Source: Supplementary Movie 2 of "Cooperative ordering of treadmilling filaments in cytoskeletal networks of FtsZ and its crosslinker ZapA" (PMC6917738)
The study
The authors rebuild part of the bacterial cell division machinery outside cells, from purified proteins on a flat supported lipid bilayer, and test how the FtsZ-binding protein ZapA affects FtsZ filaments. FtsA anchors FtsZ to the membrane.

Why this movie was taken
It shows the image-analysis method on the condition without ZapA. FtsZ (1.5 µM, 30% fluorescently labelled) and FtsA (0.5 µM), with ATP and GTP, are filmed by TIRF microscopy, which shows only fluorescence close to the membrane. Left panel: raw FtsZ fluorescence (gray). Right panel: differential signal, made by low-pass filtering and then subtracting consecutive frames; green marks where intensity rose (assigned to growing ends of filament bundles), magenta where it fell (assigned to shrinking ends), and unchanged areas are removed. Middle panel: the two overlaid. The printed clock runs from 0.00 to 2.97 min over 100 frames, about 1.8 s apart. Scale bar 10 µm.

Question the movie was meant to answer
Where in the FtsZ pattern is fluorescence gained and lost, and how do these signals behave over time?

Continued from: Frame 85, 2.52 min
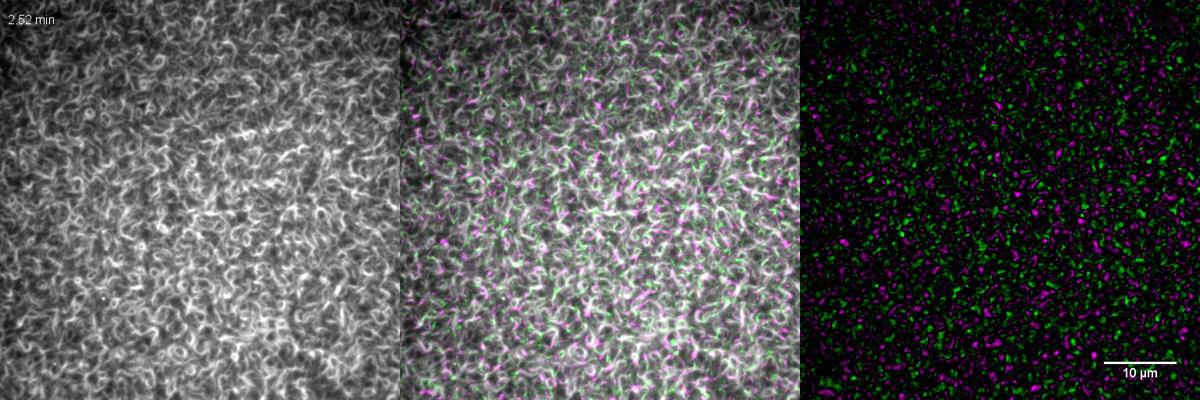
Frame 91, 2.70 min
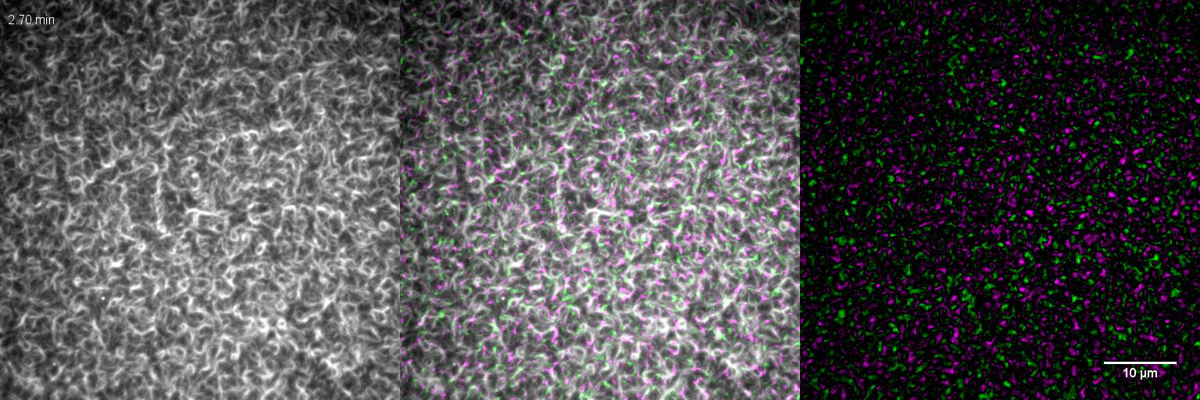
FtsZ aligns into two new straight stretches while the earlier row breaks down. Near mid-field, a short strand already faintly present at 2.52 min strengthens by about 2.58 min into a bright, straight bundle roughly 5 µm long and stays in place through 2.70 min. Just left of it, bundles form a longer, upright, irregular line. Brightening in place fits filaments joining side by side better than extension from one end. The 10 µm row above becomes patchier, keeping mainly its right part, so alignment without ZapA again proves reversible. Two small rings low in the network stay side by side throughout.

One FtsZ loss site persists for about 11 s, creeping by perhaps half a micrometre. That would fit a retreating treadmilling end, but a single patch near the resolution limit cannot establish direction. Loss sites become somewhat more prominent than gains from about 2.61 min, without visible thinning of the network, so this is probably another fluctuation around steady state or slight focus or illumination drift.

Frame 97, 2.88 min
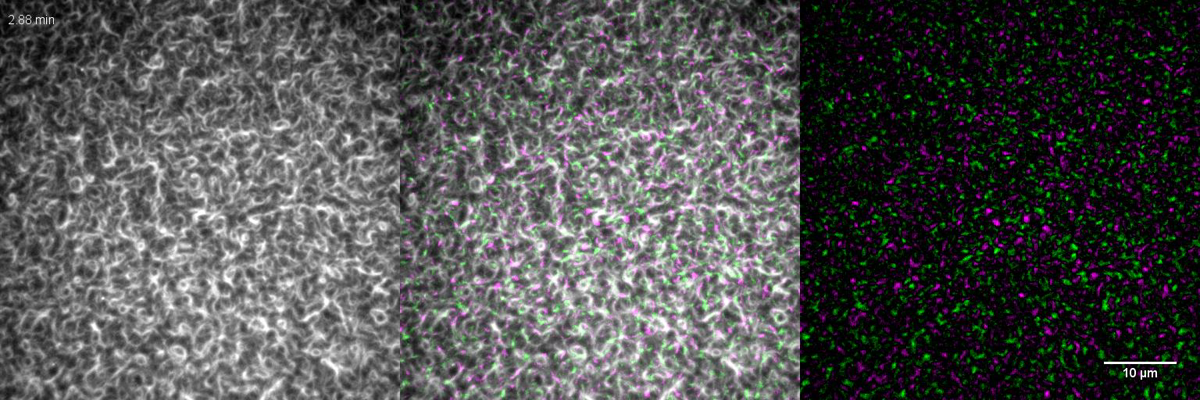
FtsZ now starts to take apart the straight bundle that brightened near mid-field. The bundle holds until about 2.73 min, then shortens from both ends, losing close to 2 µm in all by 2.88 min, while its middle gives way to oblique, overlapping pieces that stay bright. From about 2.82 min, strong loss sites sit near both of its ends and barely move for about 4 s. Disassembly of one treadmilling filament would leave loss mainly at its trailing end, so this bundle probably contained filaments of mixed polarity, or came apart as its filaments separated.

To its right, FtsZ bundles keep a shallow, broken arc roughly 10 µm long, while the upright line to the left fades. Two small rings also become distinct in the left part of the network, so local assembly continues alongside this breakdown.

One broad FtsZ gain site, 2–3 µm long, lasts about 5 s before fragmenting. Gains become more prominent from about 2.82 min, reversing the earlier prominence of losses with no visible change in density. This supports fluctuation around steady state.

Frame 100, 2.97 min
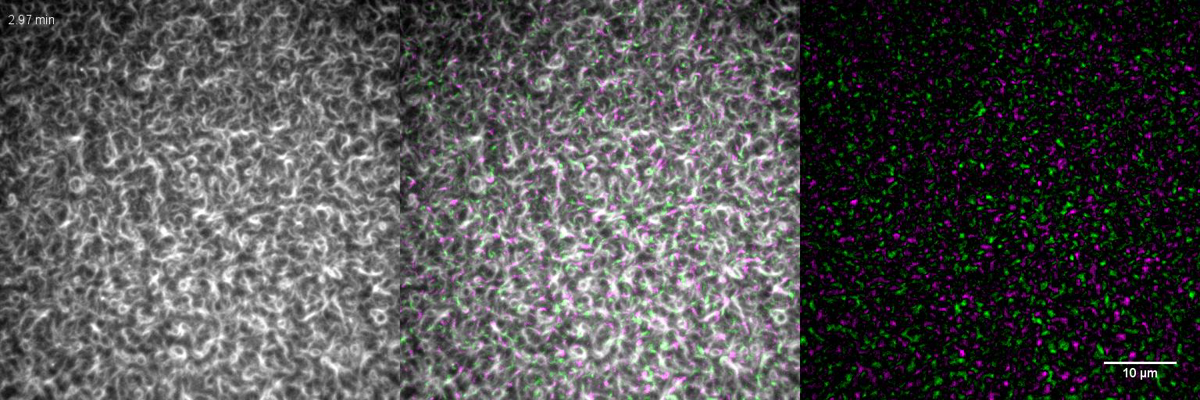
FtsZ continues to shorten the mid-field bundle, which is still present at the end. Its oblique pieces dim only slightly over these 5 s, and the strong loss sites near its ends stay almost in place until about 2.94 min, then weaken. That is expected if net loss slows as the loose ends run out, although filaments could also have shifted sideways. The shallow arc to the right can still be traced at 2.97 min. A ring about 2 µm across on the left and a smaller one at the lower right stay in place, though 5 s is too short to require subunit replacement. The compact ring that dimmed around 2.5 min also survives.

FtsZ gains lose their slight prominence and the two signals look more even, with network density unchanged. Over the whole 3 min, gain and loss stay scattered and intermingled while individual structures last from seconds to more than a minute. Most durable ring-like sites whose brightness can be followed carry it round in the same sense, although nothing travels in a common direction across the field. Persistent, handed circulation in a network of constant density is what treadmilling without ZapA should produce, and sideways rearrangement alone would not explain it.

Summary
FtsA anchors FtsZ to the membrane, where FtsZ forms a dense network of short, curved bundles and rings that is already present at 0.00 min. From other work, GTP-bound FtsZ adds mainly at one filament end while GTP hydrolysis promotes loss at the other, so filaments treadmill. Here the network keeps a similar density for 2.97 min while its individual structures are replaced. A 2 µm ring keeps its place for about 70 s, opens from about 1.17 min and is lost by about 1.41 min. A 5 µm straight bundle forms by 0.96 min and bends around a neighbouring ring by 1.59 min. A small ring distinct at 1.53 min lasts until about 2.25 min. Another packs into a dense spot by 2.10 min, then partly empties from about 2.3 min. A second straight bundle brightens by 2.58 min and shortens from both ends after about 2.73 min, but is not gone at 2.97 min. Without ZapA, bundles thus align and separate within seconds to tens of seconds, and some rings last more than a minute. Balanced treadmilling probably drives this, with sideways rearrangement contributing.

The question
Largely answered for place and timing, partly for direction. FtsZ gain and loss are small, scattered and intermingled throughout the network, with no lasting separate zones of assembly and disassembly (0.00, 0.84, 1.59, 2.34 and 2.97 min). Most sites are replaced within seconds, which is close to the memory of the filtering itself; fewer than one in ten tracked patches last 11 s. Losses are more prominent around 1.00–1.41 and 2.61–2.76 min and gains around 1.44–1.53 and 2.10–2.52 min. Total fluorescence varies by only a few per cent, nearly evenly over the field, so these swings may be illumination or focus. Longer-lived patches keep their heading more than a pattern without motion would, moving roughly 40–70 nm/s, but in no shared direction. In ring-like sites, brightness circulates mainly one way. Not every patch is a filament end, since sideways movement also creates gain and loss. The effect of ZapA needs the comparison movie.

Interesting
1. About 70% of some 210 ring-like sites lasting 18 s or more carry their brightness round counter-clockwise as displayed, typically at tens of nanometres per second, throughout the movie. This fits polar filaments treadmilling along handed curves. Similar assays report clockwise rotation (PMC10709145, PMC5979038), so the displayed sense may only reflect a mirrored image. Confidence in the bias is high, in the speed moderate. A GTPase-deficient FtsZ should stop it.

2. Ring lifetimes range from seconds to more than a minute, far beyond the roughly 7–12 s a subunit stays bound in similar assays. Rings also open, tighten or fill in. Survival may depend on a balance between renewal and filament sliding. Confidence is moderate. Single-molecule dwell times inside rings would separate renewal from stable retention.

3. FtsZ forms nearly straight alignments 5–10 µm long without ZapA (0.96–1.41, 2.40–2.70 min), some gain sites are 2–3 µm long (1.20, 1.74, 2.88 min), and one bundle loses FtsZ near both ends (2.82–2.94 min). Filaments may join sideways with mixed polarity. I am fairly confident of the alignments, less so of the cause. Mixing two FtsZ colours and imaging sparse labels faster would test joining against growth.

